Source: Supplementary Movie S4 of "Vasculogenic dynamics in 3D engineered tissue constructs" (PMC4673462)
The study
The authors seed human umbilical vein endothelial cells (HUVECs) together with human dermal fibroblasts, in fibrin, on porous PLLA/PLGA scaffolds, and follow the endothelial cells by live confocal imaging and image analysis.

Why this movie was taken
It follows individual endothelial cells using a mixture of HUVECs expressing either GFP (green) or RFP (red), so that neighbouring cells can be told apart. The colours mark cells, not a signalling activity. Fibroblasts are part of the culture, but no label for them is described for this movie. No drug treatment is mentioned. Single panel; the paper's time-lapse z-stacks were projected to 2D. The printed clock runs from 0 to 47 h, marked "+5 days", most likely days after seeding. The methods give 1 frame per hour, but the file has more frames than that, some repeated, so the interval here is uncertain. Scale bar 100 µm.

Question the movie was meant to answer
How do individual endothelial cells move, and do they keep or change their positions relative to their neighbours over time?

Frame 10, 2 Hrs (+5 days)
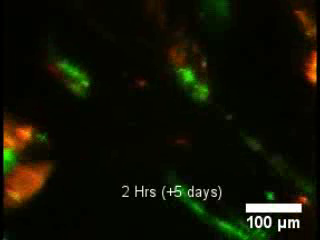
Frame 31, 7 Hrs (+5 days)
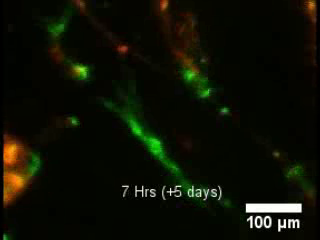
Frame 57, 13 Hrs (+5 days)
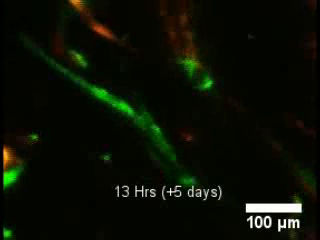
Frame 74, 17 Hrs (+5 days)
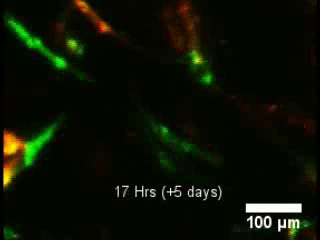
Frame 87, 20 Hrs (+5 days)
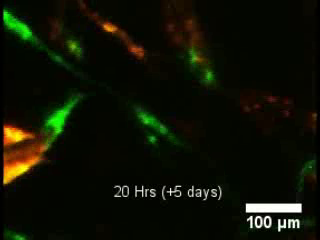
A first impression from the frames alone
A tiny GFP body crosses much of the field, speeds up, and is last seen beside the edge group just as the GFP leader emerges. Seen: a compact GFP body about 10 µm wide can be followed, if identity is kept between hourly frames, from beyond the central segment at 5 h, past it at 7-8 h, under the strand at 9-12 h and toward the edge group at 13-14 h. Estimated steps are about 20-50 µm/h early and 70-80 µm/h at 12-14 h, faster than most body movement here. At 13 h it looks like a small ring. By 16 h it is gone, while the GFP leader's protrusion has extended into the same area. The notes stop following it at about 13 h. Inference: it could be a motile cell fragment, a small rounded cell moving in an amoeboid way, or an apoptotic body carried by flow or by unseen fibroblasts. It might be taken up by, or attract, the nascent leader. The coincidence is a single event.

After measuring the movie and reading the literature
A drifting green speck, probably cell debris
One 9-µm green speck really does cross about 360 µm of the culture in nine hours and moves faster late on, but other specks wander there too and the new leading cell was already in place before it arrived, so it is most likely cell debris moved passively and not a trigger of sprouting.

What cannot be tested comes first: this file has no fibroblast label, death marker or depth, so how the speck moves is inference, from one body in one movie.

The first reader saw something real. A compact green body, 8-10 µm wide, can be placed in ten hourly images from 5 to 14 h. It travels 438 µm along its path and 356 µm net, averaging 34 µm/h over the first five steps and 67 over the last four. The movie has 48 distinct images, one per hour, so repeated frames do not create the speed. The doubtful link is at 11 h, where the body lies over the end of the green strand. It is also printed, unmarked, in Fig 2B.I.

Three details change. The body is gone at 15 h, not 16 h. The ring at 13 h is compressed pixels. And it is not alone: a second green speck leaves the edge group and returns, perhaps on a faint orange process, and a grey speck crosses the upper right at about 50 µm/h and then reverses.

The grey speck carries both colours weakly, so it need not be endothelial, yet it moves about as fast. This suggests an unlabelled mover. Fibroblasts fill these scaffolds in about four days, and the body first appears beside a green chain breaking into dots. I therefore favour a shed fragment moved on or in fibroblasts, at about 50%. Against that, body and grey speck head the same way in three of four hourly intervals from 10 to 14 h, which fits a shared drift; and 70-80 µm/h is fast for fibroblasts. Self-propulsion also remains possible.

The link to the leader does not hold up. Green signal is at the group's edge in nine of nine images from 6 to 14 h, and at 9 h is already large with the body still about 325 µm away. The body is last seen about 70 µm short of the group. The protrusion does start at 14-16 h, so the timing coincides, once.

Of four other movies opened, one (S3) has a tracked compact cluster, moving 10-34 µm/h; S6 has drifting bodies by eye. None shows this speed or a match with a new leader. Endothelial apoptotic bodies and their clearance by mobile cells are known (PMC6031709), as is engulfment by fibroblasts (PMC5712531). What is left as new is one trajectory, most likely of ordinary debris.

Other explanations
1. Passive drift in fluid or local gel movement (about 23%). For: shared direction with the grey speck in 3 of 4 intervals at 10-14 h, and both are fast at 12-14 h. Against: opposed at 10-11 h; the second GFP speck moves only 6-9 µm per hour at 12-14 h, though it may be tethered; a nearby red spot stays put by eye. It prints as one spot, unlike the dot chains in S6, so it is slow during a stack.

2. Self-propelled small cell or motile enucleate fragment (about 17%). For: changes direction, speeds up, late speed about four times the paper's 17 µm/h sprout average. Against: about 9 µm, no protrusion seen, and an unlike grey speck moves similarly. Hourly images cannot separate active from passive movement.

3. Identity swap among several particles (about 8%). Weak point 10-12 h at the strand.

4. Taken up by, or attracting, the leader (2% or less). Against: leader GFP at the edge from 6 h, no contact seen, no depth. Not strictly excluded: protrusion at 14-16 h points toward the body's last area. Disappearance also fits fading, leaving the stack or uptake by any cell.

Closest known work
Nearest opened: PMC6031709 (passages). Live imaging in zebrafish brain of endothelial cells forming apoptotic bodies during vessel pruning (8 of 55 pruning events with apoptosis), with microglia migrating to and engulfing them. Same: endothelial fragmentation and a mobile other cell type. Differs: in vivo, professional phagocytes, no long transport in the passages read. Left as new here: one hourly trajectory of one speck in a co-culture, with its cause untested.

PMC5712531 (opened by passages): review saying fibroblasts and endothelial cells can engulf apoptotic cells. Makes fibroblast handling plausible; no tracking of carried debris seen.

PMC4673462 (opened): source; same images, follows tip switching and sprout speed, not specks.

PMC6045577, PMC4552846: abstracts only, loosely related.

Seven searches showed no paper on an endothelial fragment travelling to a future tip cell; a limited search.

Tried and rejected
Noise or compression artefact: rejected, stable size in ten hourly images, and printed in Fig 2B.I.
Repeated frames: 48 distinct images, one position per hour used.
Whole-field drift: a red spot near (185,157) stays put by eye; my automatic centroid of it was contaminated and is not used.
Shared drift with the grey speck: NOT rejected, 3 of 4 intervals agree in direction.
Ring at 13 h: rejected.
Automatic blob list was swamped by clock text and cut off; used only as a check to 13 h.
A check and part of a check failed and were redone.
S3 speeds use the brightest two-colour pixel and are rough.
Not run: tracking in S5 and S6; any 3D test.

